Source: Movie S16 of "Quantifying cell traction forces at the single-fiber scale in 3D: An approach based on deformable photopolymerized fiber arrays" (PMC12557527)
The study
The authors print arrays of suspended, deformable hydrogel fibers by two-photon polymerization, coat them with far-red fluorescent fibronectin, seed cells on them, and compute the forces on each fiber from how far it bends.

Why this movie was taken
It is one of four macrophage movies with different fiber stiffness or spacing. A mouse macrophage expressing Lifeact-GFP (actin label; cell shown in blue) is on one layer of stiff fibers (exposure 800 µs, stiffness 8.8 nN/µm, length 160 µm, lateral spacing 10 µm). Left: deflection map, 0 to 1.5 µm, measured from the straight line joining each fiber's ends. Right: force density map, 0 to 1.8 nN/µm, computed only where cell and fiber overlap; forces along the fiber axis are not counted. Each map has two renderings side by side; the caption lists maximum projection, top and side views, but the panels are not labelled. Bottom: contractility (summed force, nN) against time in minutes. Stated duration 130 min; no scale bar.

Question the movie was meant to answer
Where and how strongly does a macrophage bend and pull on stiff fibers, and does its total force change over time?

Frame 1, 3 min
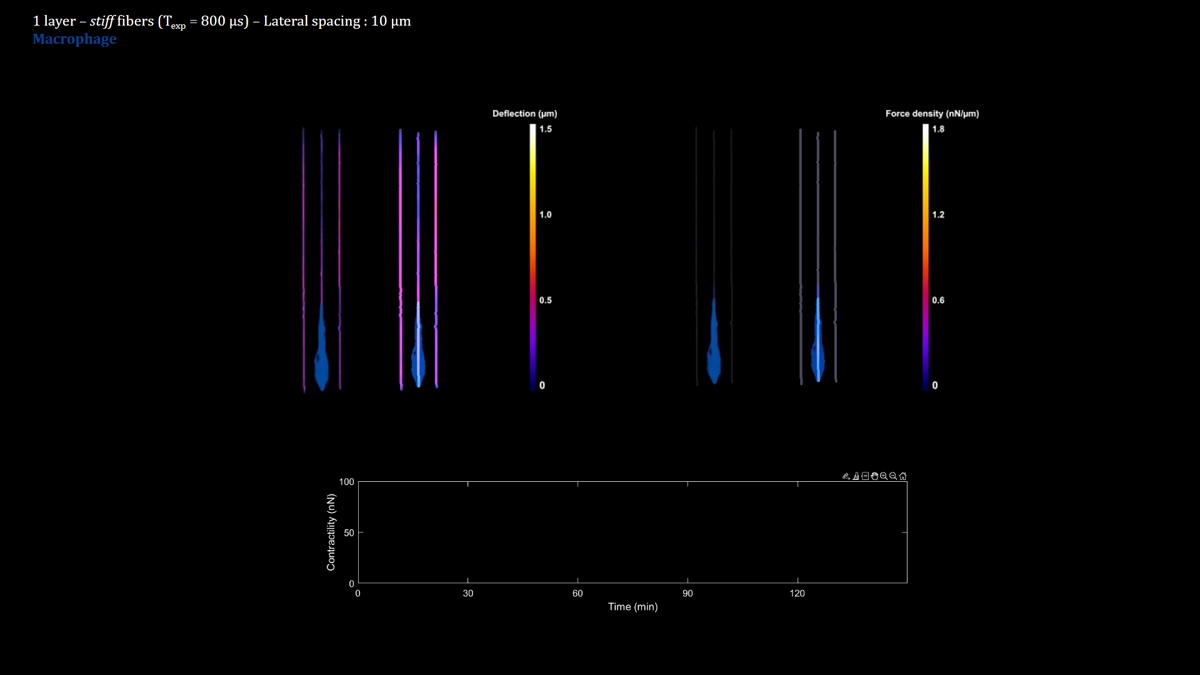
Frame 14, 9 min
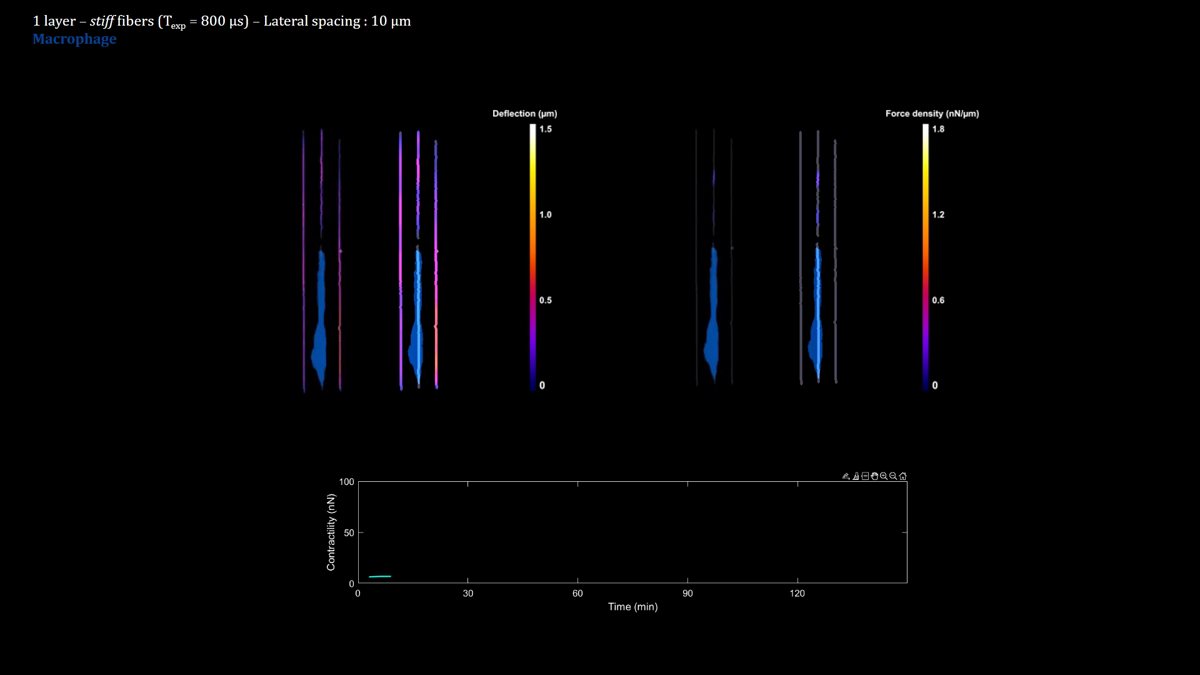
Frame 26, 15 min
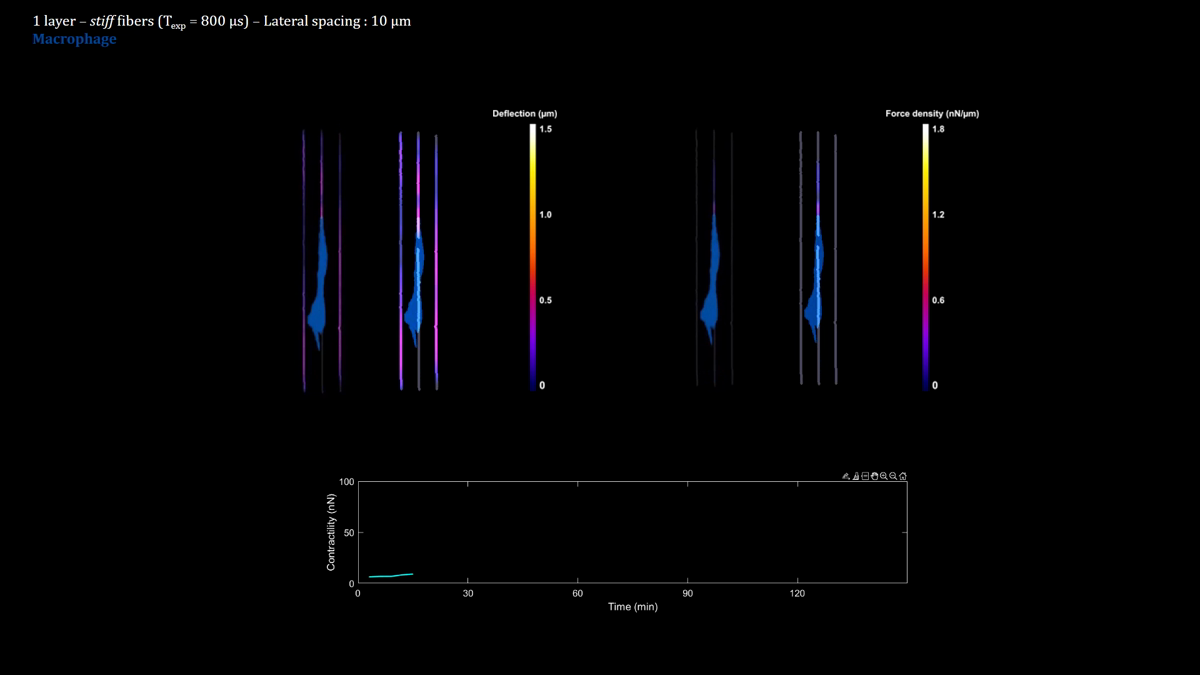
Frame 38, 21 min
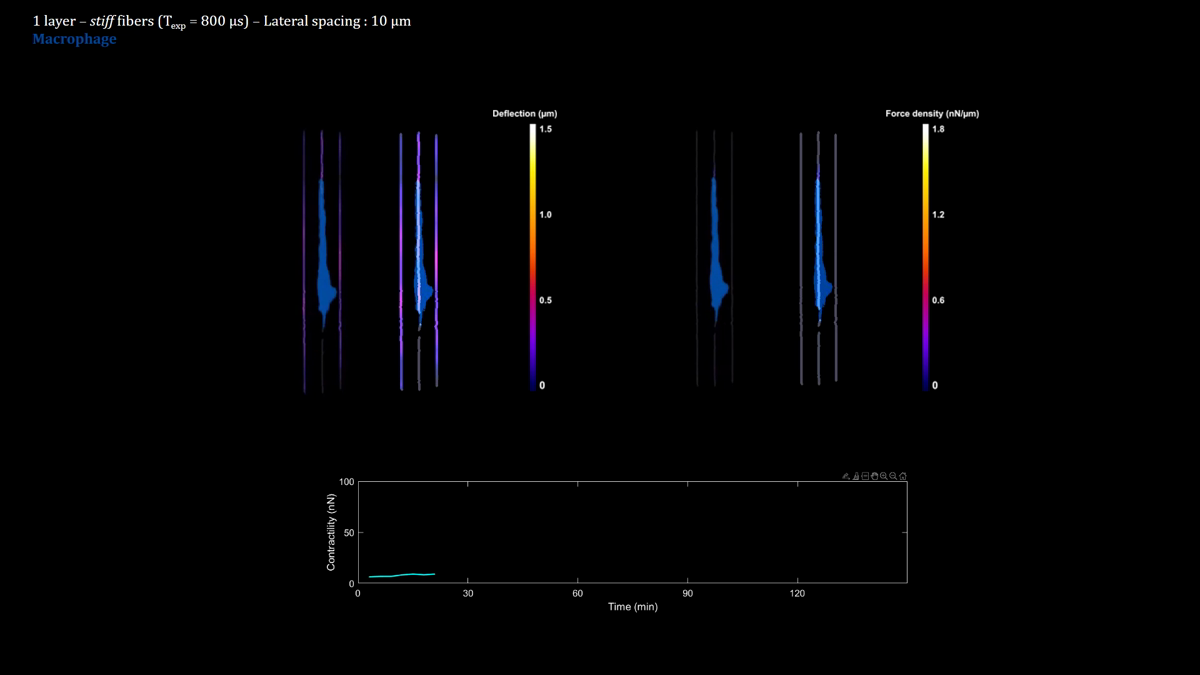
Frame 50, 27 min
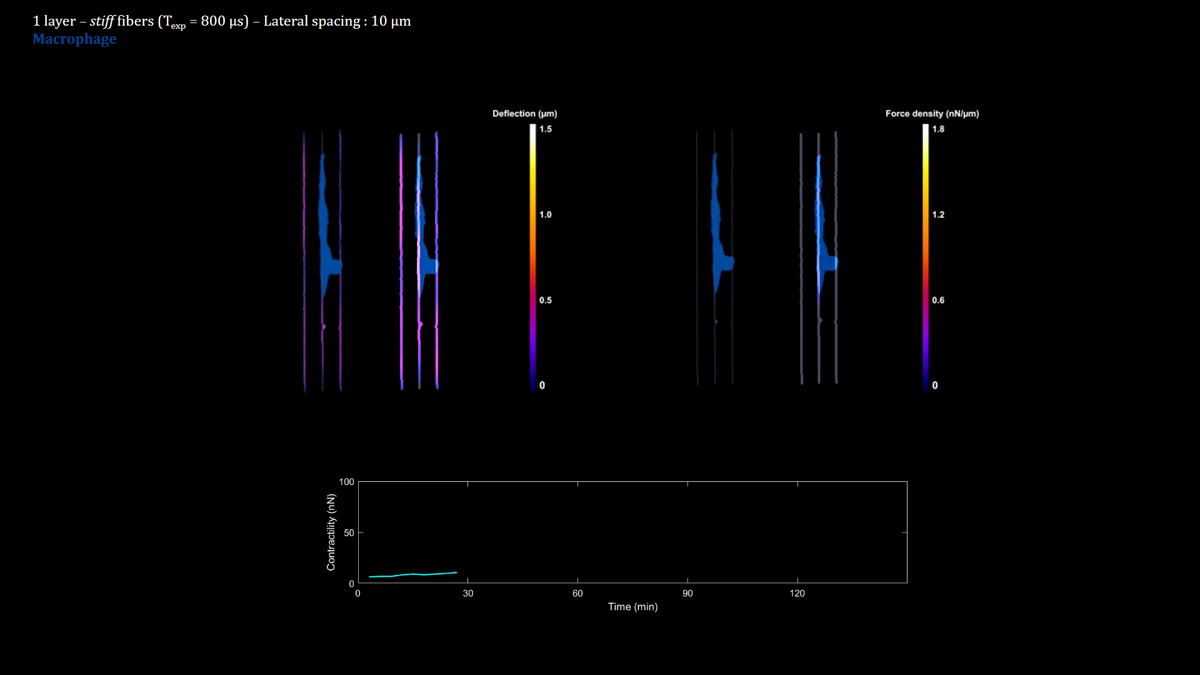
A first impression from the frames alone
The single-fiber contractility of 6-15 nN may be largely a measurement floor. Seen: contractility reads 6-15 nN while the cell mostly holds one fiber, with no sharp bend and with untouched fibers showing similar deflection. Established: a slow cell attached to a single fiber cannot exert a net sideways force, because nothing else supplies the reaction; only balanced local bending remains. Inference: much of this signal could come from trace noise and built-in curvature multiplied by contact length. The true increase on bridging may then be larger than the several-fold rise reported. Values after 42 min could include a real reaction if the hidden front grips the support.

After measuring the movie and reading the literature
Macrophage force on one fiber near measurement floor
While this one macrophage crawls along a single fiber, perhaps a third to two thirds of its reported 5-10 nN pull could be tracing error, because neighbouring fibers it is not touching give a sizeable apparent force when put through a re-implementation of the published calculation.

For its first half hour this macrophage is stretched along a single stiff fiber, apart from brief touches of a neighbour. Plotted contractility is then 5.5-9.5 nN; it climbs to 26-48 nN once the cell bridges to the next fiber. Is the early value a cell pulling, or a ruler trembling? The decisive test, the authors' code run on cell-free fibers, could not be done here.

The next best control is the fibers the cell is not touching. They show 0.11-0.35 um of apparent deflection, changing every frame, about the size of one voxel (0.3 um). I gave them imaginary contacts at the cell's own positions and solved for force with the published stiffness, node count and regularization. They returned a median of 4.9 or 2.7 nN depending on the misfit norm (28 fiber-times), or 63% and 43% of the simultaneous curve. They reached half the curve at 8 or 5 of 11 times. Bridging is the positive control: the newly held fiber bends toward the cell at 6 of 6 time points from 63 to 78 min while the third fiber stays still. The bridging pull is therefore real; its size is not verified, because my solver returned only 28 or 14 nN against 37.

Several results speak against a pure floor. Mock forces fall below the curve at 9 or 11 of 11 times. At the four early times with an unbroken trace, the held fiber gave more than the bare ones at 2 or 3 of 4. Its in-plane wobble is higher, 0.12 against 0.08 um. Small opposing forces along one fiber would hide in the noise.

The cause is untested. The SI defines deflection as an absolute distance, so noise might never cancel: simulated white noise of 0.3 um gives 1-2 nN signed but 7-8 nN rectified. Yet correlated noise gives 7-22 nN either way, and in-plane noise in the rendered movie looks smaller than 0.3 um.

A separate fault is visible: the held fiber's trace is broken at 7 of 11 early times, and 30% of its decoded force lies beyond the cell outline.

So the reading is partly supported: for this cell, a substantial part of the early signal may be floor, and comparisons of low single-fiber values need a bare-fiber control. Noise posing as traction is well known on flat gels; I found no fiber-specific report. The evidence is one cell, one partial repeat (S15, 5 of 9 time points), compressed video and a re-implementation.

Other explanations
1. Real local opposing forces along one fiber: +/-5 nN 16 um apart bends the model fiber only 0.10 um, so a few nN would hide in the noise. Facts (a)-(c) favour some real signal. About 25% as the main source before 36 min.

2. Broken trace of the held fiber, rather than general noise: visible at 7 of 11 times, with force drawn outside the cell. But 3 and 6 min (5.5, 6.3 nN) have no break, so it is not the whole answer. About 60% that it matters.

3. Reaction through the scaffold end or a neighbour: only brief neighbour contacts up to 33 min; plausible from 36 min, when the middle fiber leans left by 0.45-0.67 um at 7 of 8 time points from 39 to 60 min (excluding none but 36), before the bridge at 57-63 min. The baseline uses truncated ends, so this is not decisive. About 55% for part of the 36-54 min excess.

4. Force growing with contact length: r=0.56, 11 points; predicted by floor and by adhesion alike, so it does not discriminate.

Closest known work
Nearest opened: PMC6345967: in flat-gel traction force microscopy, noise produces background traction outside the cell that, with L2 regularization, is almost comparable to the real cell force. Same: noise becomes apparent force in a regularized inversion. Differs: signed 2D displacements, no fibers. Left as new: only the size of the effect for this fiber method in this movie, plus the broken trace.
PMC9982589 (opened): suspended-fiber force microscopy reports force for cells on two parallel fibers; in the passages read single-fiber cells get actin and nuclear shape, no force. No floor tested there.
PMC5325618 (abstract only): reconstruction can under- and overestimate traction.
PMC7374753 (abstract only): fiber networks as force sensors; lateral protrusions engage neighbouring fibers.

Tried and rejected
Signed vector sum: impossible from the movie; replaced by the signed in-plane centre-line trace, which has no z. Integrating the force map to reproduce the curve: order of magnitude only (2-7 nN early; 46-54 at 66-69 min vs 42-43), and far below it at some late times, because colours under the cell saturate or mix; not used as calibration. L1 solves scatter widely (up to 15.6 nN on a bare fiber), so both norms are given. Rectification as proven cause: rejected, since correlated noise gives a floor without it. Stiffness scaling: no single-fiber phase in S13-S15. First curve extraction failed and was redone.

